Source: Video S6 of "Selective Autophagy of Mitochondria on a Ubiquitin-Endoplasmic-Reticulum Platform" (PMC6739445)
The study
The authors treat cultured mammalian cells with ivermectin (IVM), a drug that fragments mitochondria and induces mitophagy, the selective autophagy of mitochondria. They use genetics, live imaging, super-resolution and electron microscopy to study how the autophagy machinery and its targets are coordinated.

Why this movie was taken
In non-selective autophagy the endoplasmic reticulum (ER) is a cradle for assembling autophagosomal membranes; its role in selective autophagy was unknown. Live HEK293 cells expressing GFP-ATG13 (an early autophagy protein, part of the ULK complex), CFP-ER (an ER marker) and mCherry-MITO (a mitochondrial marker) were treated with IVM and filmed by wide-field fluorescence. Display colours differ from the fluorophores. Four stacked panels, top to bottom: ATG13 (red), ER (green), MITO (blue), and the merge with a clock. The clock runs from 00:00 to 06:30 (read as min:s), about 10 s per frame; the time since IVM addition is not stated. No scale bar is visible in the frames supplied.

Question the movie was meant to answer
How are ATG13 structures positioned relative to mitochondrial fragments and the ER over time?

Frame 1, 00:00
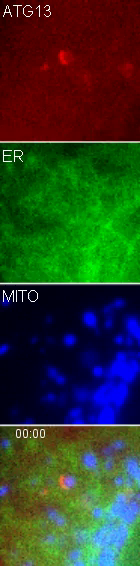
These cells are already well into the early steps of mitophagy: IVM has broken their mitochondrial network into pieces, and at least one piece carries autophagy machinery. Rounded, separate fragments lie scattered through the cytoplasm beside a crowded mass whose individual mitochondria cannot be told apart.

ATG13 is a subunit of the ULK kinase complex, which gathers early at sites where an autophagosome will form and helps recruit the lipid kinase and membrane-building factors that act next. In mitophagy, damaged mitochondria are generally marked with ubiquitin, and receptors link that mark to this machinery. Here ATG13 forms a crescent against one side of a single round fragment, curving partly around it. The shape suggests that the fragment's surface is templating the assembly, though ATG13 reports the initiation complex, not a closed membrane. A fainter ATG13 spot nearby and a patch at the edge of the crowd may be other early sites. Most fragments carry no obvious ATG13, so engagement appears selective or staggered in time.

The ER pervades the region as a dense meshwork. In starvation-induced autophagy it cradles the growing membrane; whether it does so here is the open question. The ER is no brighter around the coated fragment than a little farther out, so no cradle shows yet. Wide-field blur makes some overlap with ER almost unavoidable, so a single frame cannot establish contact. What matters next is whether ATG13 extends around the fragment, and whether ER strands stay with both.

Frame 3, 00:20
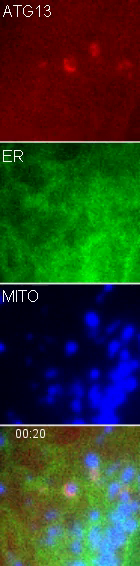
ATG13 stays attached to its mitochondrial fragment, so the initiation machinery is riding on its cargo. The one-sided crescent becomes a fainter, almost complete ring at 00:10, then a brighter cup at 00:20 that opens on a different side, as the fragment drifts slightly. ATG13 can therefore surround much of the fragment, but this is not steady growth towards closure. Tumbling of a curved assembly, or a change in focus, could expose different parts of it; rapid ATG13 exchange is also possible.

A second ATG13 patch, diffuse at first, travels towards a larger fragment and sharpens beside it. A dim mitochondrial signal appears to move along with it, so this is probably another engaged fragment coming towards focus rather than machinery newly recruited to the large one.

The ER meshwork shifts around these sites within seconds, and both remain in ER-rich cytoplasm, but no particular strand can yet be followed with either.

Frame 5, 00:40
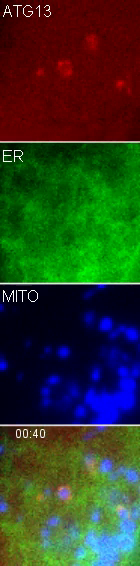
ATG13 now surrounds the tracked fragment: the cup open on one side at 00:20 and 00:30 becomes a broader, dimmer, uneven ring by 00:40, with the mitochondrion still inside. The initiation machinery can evidently coat most of the cargo surface. Because a similar ring appeared and was lost around 00:10, this could be turning or refocusing of a curved shell as easily as growth, and it does not show a sealed membrane.

The second ATG13 patch parts from the large bright fragment and remains beside a dim one, supporting the idea that the dim fragment is its cargo. At the edge of the mitochondrial crowd, a third ATG13 assembly sharpens into a bent strand over a fragment at 00:30, then looks more compact, still on its edge. Several fragments are therefore engaged in parallel.

At 00:30 curved ER strands seem to follow the second and third sites, the first hint of local ER wrapping. They blur by 00:40, so lasting contact is unproven.

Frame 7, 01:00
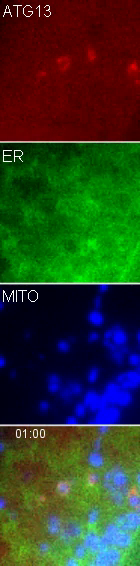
The ER now outlines the ATG13-coated fragment, the first sign in this movie of a cradle around mitophagy cargo. At 00:50 a small ER loop surrounds the mitochondrion along the same path as a tight ATG13 ring. At 01:00 the ER there is still brighter than the mesh around it, though the loop has filled into a patch. Because ER and ATG13 overlap, GFP leaking into the CFP channel could contribute, and two frames cannot show stable contact.

ATG13 remains wrapped around the fragment through a third consecutive frame, so this shell lasts longer than the brief ring at 00:10. By 01:00 it is dimmer and less even, with the mitochondrion inside throughout. The mitochondrion dims too, so part of this change is probably focus. A small ATG13 bump on the ring at 00:50, beside a tiny dim fragment, is gone by 01:00 and was probably a passing neighbour.

The second site blurs, then sharpens together with a small mitochondrial fragment, strengthening the case that the two move as one unit, if it is the same pair. ER brightens beside it at 01:00. At the third site ATG13 looks broader around its fragment at 00:50 and is a one-sided cap at 01:00, so apparent coverage is reversible there as well.

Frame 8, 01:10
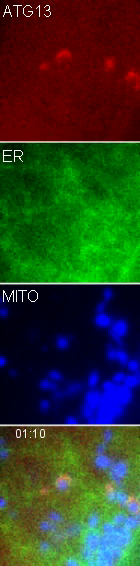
ATG13 on the tracked fragment rearranges: the ring gives way to a bright cap on one side, with only a faint trace around the rest. The fragment has barely moved, its mitochondrial signal is no weaker, and the total ATG13 on it is about the same, so loss of focus explains this poorly. Either a lopsided shell has turned, or ATG13 has moved from one part of the surface to another. In other IVM-treated cells ATG13 joins and leaves the same mitochondrion several times, and new domains form away from the main coated region [PMC8143212], so redistribution deserves as much weight as turning. Either way, the case for stable, even coverage weakens.

ER stays brighter around the fragment than in the mesh beyond it, mostly on the capped side, so ER association outlasts the loop seen at 00:50. Overlap with the brightest ATG13 leaves GFP leakage as a possible contributor.

The second site takes another large step, about as far as in the previous interval: its ATG13 becomes a compact spot and reappears nearer the mitochondrial crowd, at the edge of a small fragment. The fragment formerly beside it is gone from its old position, so the two probably travelled together, although the neighbouring mitochondria rearrange too much in 10 s to be certain. The small ATG13 satellite also shifts along with a very faint mitochondrial signal, perhaps a tiny piece of cargo.

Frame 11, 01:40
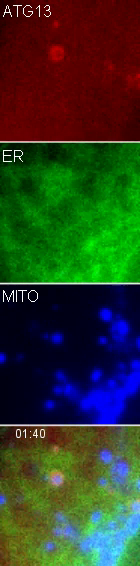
More ATG13 gathers on the tracked fragment and then spreads around it, a wave of recruitment rather than a change of view alone. Between 01:10 and 01:30 the total ATG13 on the fragment rises by about half, while its mitochondrial signal ends almost unchanged, so better focus does not account for the gain. ATG13 is a bright cap on one flank at 01:20, a thick, small ring, heavier on one side, at 01:30, and a rounder, more even ring at 01:40, the mitochondrion centred inside. In other work on IVM-induced mitophagy, ATG13 arrives in successive waves on the same cargo [PMC8143212], and this rise fits one such wave; turning may still contribute to the changing shape.

Meanwhile the fragment wanders there and back with its coat, although the surrounding mitochondria and mesh do not share the motion, so ATG13 must be anchored to it.

ER follows the same course. It brightens along the capped flank at 01:20 and forms a small loop around the mitochondrion by 01:40, inside an ER-rich patch. ER at each new position suggests that it accompanies the pair, though wide-field blur leaves contact unproven.

A small ATG13 spot, perhaps the earlier satellite, moves away from the ring. The sites by the mitochondrial crowd shift, then fade at 01:40, through defocus or disassembly.

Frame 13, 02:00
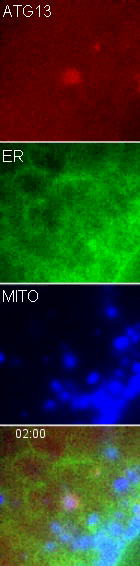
The tracked fragment carries its ATG13 coat through its largest move so far, about three times its own apparent width toward the mitochondrial crowd between 01:40 and 01:50, then slows. The coat keeps pace while the mesh and most other mitochondria stay put, strengthening the case that it is anchored to the cargo. Its even ring becomes lopsided at 01:50 and a broad, filled patch by 02:00. The total ATG13 changes little, and the mitochondrion also softens at 02:00, so the filled patch is more probably a change of focus or viewing angle than ATG13 invading the fragment.

At 01:50 ER is brightest along the ATG13-heavy flank, so some ER is beside the cargo at once after this move. GFP leakage could mimic so close a match. By 02:00 the ER there is diffuse, with no loop, so ER association is weaker or less visible than at 01:40.

The small ATG13 satellite separates from the ring, then turns toward the crowd. A faint mitochondrial signal lies with it at 02:00, as at 01:40, supporting the idea that it has its own tiny cargo. A curved ER strand lies near it at 01:50 and again at 02:00, if it is the same strand.

ATG13 beside the crowd persists at 01:50 and then sits at the edge of view, so its earlier fading need not mean disassembly.

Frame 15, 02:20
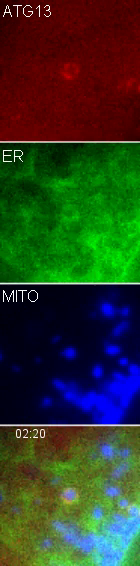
ATG13 thins on the tracked fragment as ER outlines it again. The filled patch at 02:00 resolves into a small ring, brighter on one flank, at 02:10 and a thinner, hollow ring by 02:20. Between those last two frames the total ATG13 on the fragment falls by about a quarter to a third, while the mitochondrion inside sharpens and brightens slightly. Defocus should have weakened both, so some ATG13 has probably left the surface, in line with the repeated arrivals and departures reported for IVM-induced mitophagy [PMC8143212]. The fragment stays engaged, with ATG13 heaviest on one side. The unit first moves slightly back from the mitochondrial crowd, then slows.

At 02:20 a clear ER loop coincides with the ATG13 ring, sharper than the loops at 00:50 and 01:40. GFP leaking into the CFP channel is a poor explanation, because ATG13 was brighter at 02:10 without a comparable ER loop. Such loops have now recurred around the same cargo, though blur still prevents proof of attachment.

The satellite's ATG13 and faint mitochondrial signal disappear together by 02:10, so it probably left focus. ATG13 beside the crowd comes further into view near small fragments, confirming that engagement persists there.

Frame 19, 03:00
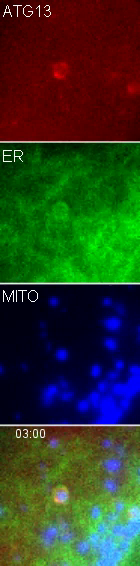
ATG13 returns to the tracked fragment and ER then encloses both, the strongest evidence so far for an ER cradle around mitophagy cargo. The total ATG13 rises from its low at 02:20 back to its earlier level by 02:40, while the mitochondrion brightens only slightly, so fresh recruitment is more likely than refocusing alone. It comes back as a cup that opens on one side at 02:30 and 02:40, then spreads into an uneven ring. The fall and recovery within about 30 s looks like one wave of ATG13 leaving and another arriving.

The ER loop seen at 02:20 is no longer clear at 02:30 and 02:40, then returns as a broad outline, heaviest on one flank, at 02:50 and a clear ring by 03:00. ATG13 is already bright at 02:40 without this ER ring, and at 03:00 the two are brightest on different sides, so GFP leakage alone is unlikely to create the loop. ER strands may be wrapping the site intermittently, or a lasting cradle may be passing through focus.

The coat stays with the fragment as it wanders back and forth. A tiny mitochondrial piece seems to touch the fragment at 02:30 and is gone by 02:40; fusion cannot be inferred.

Faint ATG13 accompanies another small fragment at 02:40 and perhaps 02:50, possibly a new engaged site, while ATG13 beside the mitochondrial crowd persists.

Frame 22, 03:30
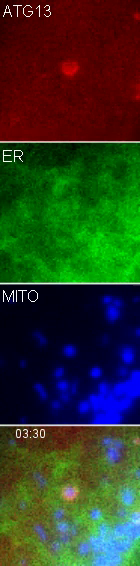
The tracked fragment keeps its ATG13 coat while the ER around it is remodelled, so the initiation machinery holds this cargo more steadily than any visible ER loop does. The clear ER ring of 03:00 is gone by 03:10, although ATG13 still forms a ring there and at 03:20. This further weakens GFP leakage as an explanation for the loop, but leaves open whether the ER let go or its encircling strands left focus.

An ER strand approaches the site at 03:10 and broadens beside it by 03:20, so contact may continue without full enclosure. At 03:30 the surrounding ER is diffuse, and a small ER loop nearby contains no ATG13, a reminder that the mesh makes loops by itself.

The fragment jumps at 03:10, then only jitters, with ATG13 keeping pace. By 03:30 the coat is a filled patch, heavier on one side, consistent with turning or refocusing.

Another ATG13 assembly appears at the edge of view from 03:10, while nearby small fragments remain uncoated, so engagement is still selective.

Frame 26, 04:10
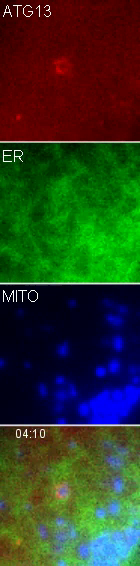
The ATG13 coat persists and travels with its mitochondrion, while ER again outlines the site, supporting repeated ER association with this cargo. A small ER ring coincides with ATG13 at 03:40 and becomes a broader, less distinct loop at 03:50. At 04:00, as the fragment shifts away from the mitochondrial crowd, an elongated ER outline lies along it, suggesting that ER follows or already occupies its path; by 04:10 only indistinct mesh remains there.

ATG13 changes from a filled patch to a ring and back, then to a lopsided ring at 04:00. By 04:10 the ring is thin, dim and broken. Early ATG13 release is possible, but the enclosed mitochondrion also dims and loses its round outline, so a shift in focus or turning is at least as likely.

A compact ATG13 spot appears at 03:50, far from the crowd, and persists through 04:10 without a clear mitochondrial signal. It may be a nascent site, a non-mitochondrial one, or one whose cargo is too faint to see.

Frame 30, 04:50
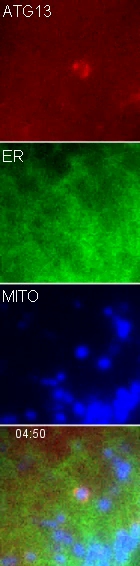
The tracked fragment is still engaged by the initiation machinery, so the faint, broken coat at 04:10 was not the start of lasting ATG13 release. The mitochondrion and a bright, tight ATG13 ring sharpen together at 04:20, pointing to focus or turning. The ring then becomes uneven, and by 04:50 it is a bright spot opposite a crescent. The mitochondrion stays round and sharp, so defocus explains this less well; a turning, patchy shell or local ATG13 redistribution is possible.

After wavering until 04:30, the unit moves toward a similar-sized fragment that carries no visible ATG13, again showing selective engagement. Uncoated fragments nearby line up at 04:40 and separate by 04:50; fusion or fission cannot be inferred.

ER mesh thickens around the site, and a small ER loop seems to coincide with it at 04:40, then blurs, consistent with repeated but unproven cradling. The isolated ATG13 spot is gone by 04:20, through loss of focus or disassembly.

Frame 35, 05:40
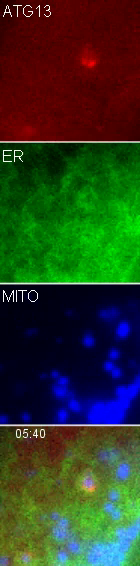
ER again stays with the engaged mitochondrion over several frames, strengthening the case for a lasting cradle. The ATG13-coated unit moves farther from the mitochondrial crowd until 05:10, steps slightly back, then nearly settles. ER brightens beside it at 05:10, covers the site as a strong, broad patch at 05:20 and 05:30, and opens into a loop around it by 05:40. By then ATG13 is mainly a cap on the crowd-facing side, so GFP leakage cannot easily explain the fuller ER loop. Wide-field blur still prevents proof of membrane contact.

ATG13 passes from a lopsided coat to two opposed arcs at 05:20, with a small extra bulge, then to a cap from 05:30. The total ATG13 stays about the same from 05:20 to 05:40, so this is rearrangement, through turning or redistribution over the surface, rather than disassembly.

Nearby uncoated fragments gather into a short chain without clear fusion. ATG13 at the field edge fades after 05:10. On another, smaller peripheral fragment a faint ATG13 haze appears by 05:20 and slowly strengthens, probably initiation starting at a new site.

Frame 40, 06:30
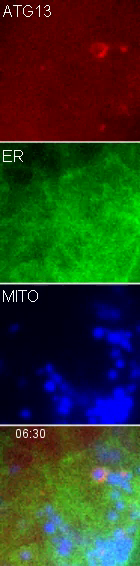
One smaller site gains and then loses ATG13 while keeping its mitochondrion, the clearest evidence so far that the initiation complex leaves its cargo. ATG13 strengthens around this peripheral fragment at 05:50, peaks at 06:00 and 06:10, falls to about half by 06:20 and is almost gone at 06:30. The fragment keeps nearly the same brightness throughout, so focus cannot easily explain the loss. Since first appearing at 05:20, this ATG13 pulse has lasted roughly a minute. It may end initiation here or be one wave of several, as reported for other IVM-treated cells [PMC8143212]; the cargo's later fate is unseen.

The tracked fragment, by contrast, keeps its coat to the end: a cap, then an open crescent from 06:10, then an uneven ring. It drifts toward the large uncoated fragment until 06:00. That neighbour looks elongated at 06:20 and lies in a clump by 06:30; clustering and fusion cannot be separated. New ATG13 spots keep appearing: one within the mitochondrial crowd from 05:50, and one on a small mitochondrion at 06:20 that probably moves into the clump.

ER brightens along one side of the tracked fragment at 05:50 and 06:00, then blurs into mesh while remaining slightly brighter there. At the peripheral site ATG13 is bright at 06:00 and 06:10 with almost no matching ER rise. This argues against strong GFP leakage, and it means an ER cradle is not visible at every site. Overall, ER association recurs at the tracked fragment while ATG13 persists, supporting a dynamic cradle without proving contact.

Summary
IVM has broken the mitochondria into fragments, and the autophagy initiation machinery engages only some of them. ATG13 reports the ULK complex, which in other work is recruited early to damaged, ubiquitin-marked mitochondria and helps start membrane assembly.

One round fragment carries an ATG13 crescent at 00:00 and keeps ATG13 to the end, as a ring at 01:00 and 02:20, a thin, broken ring at 04:10 and an uneven ring at 06:30. These changes reverse, so they do not show steady growth to closure. Some come with focus, as at 04:10, when the mitochondrion dims too. Others are real changes in amount: ATG13 rises by about half from 01:10 to 01:30, and falls by about a quarter to a third at 02:20 before recovering by 02:40, without matching changes in the mitochondrion. ATG13 travels with the fragment, notably around 01:40–01:50 and 04:50–05:10, so it is anchored to its cargo. Other fragments gain or carry ATG13, and one small peripheral site gains it from 05:20 and loses it by 06:30. ER is not enriched around the tracked fragment at 00:00–00:10, first outlines it as a loop at 00:50, and recurs there for the rest of the movie. Membrane closure and degradation are not reported by these markers.

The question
The movie answers in large part. ATG13's position relative to mitochondria is clear: it lies on the surface of individual fragments, as a cap or ring with the mitochondrion inside, and moves with them (00:00, 01:00, 02:20, 06:30). ER is concentrated around the ATG13-coated fragment. It is clearly brighter there than a little farther out in 33 of 40 frames, against about 11% of views of uncoated fragments, and the extra ER moves with the cargo: positions the fragment has left or not yet reached lack it. Averaged over the movie, the ER forms a ring around this mitochondrion. Distinct loops appear at 00:50, 01:40, 02:20, 03:00, 03:40 and 05:40; between them the outline dissolves into mesh or a one-sided patch, as at 04:10 and 06:00. GFP leakage is unlikely to explain this, because the tracked fragment at 00:00–00:10 and the peripheral site at 06:00–06:10 are bright in ATG13 with little or no ER rise. The same sites show that ER enrichment does not always accompany ATG13. Wide-field blur prevents proof of membrane contact or continuous enclosure, and one ER loop at 03:30 contained no ATG13.

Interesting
1. ATG13 coverage switches between cap and ring within 10–20 s, and its amount on the fragment rises and falls. A patchy shell may be turning, or ATG13 may leave and return to new parts of the surface. Repeated ATG13 arrivals on the same cargo are reported for IVM-induced mitophagy, proposed to coat successive patches of it [PMC8143212]. I favour repeated recruitment with some turning, with moderate confidence, since 10 s sampling in one plane cannot separate them fully. Fast volumetric imaging would test rotation; photobleaching part of the ring would test exchange.

2. A small peripheral fragment carries visible ATG13 for only about a minute, while the larger tracked one keeps it for 6.5 min. Elsewhere, the number of ATG13 arrivals rises with the diameter of the fragment [PMC8143212], so smaller cargo may need fewer rounds. With one example, whose later rounds would be unseen, confidence is low to moderate. Measuring ATG13 lifetime against fragment size, with LC3 or WIPI2 to mark progress, would test this.

3. Similar-sized neighbours remain without visible ATG13, even beside the coated fragment (04:50–06:00). Selectivity is fairly certain within this focal plane; its cause is not. Fragments may differ in damage, ubiquitin or receptor density, or simply timing. Imaging ATG13 with ubiquitin and membrane-potential reporters, then lowering ubiquitination, would separate these possibilities.

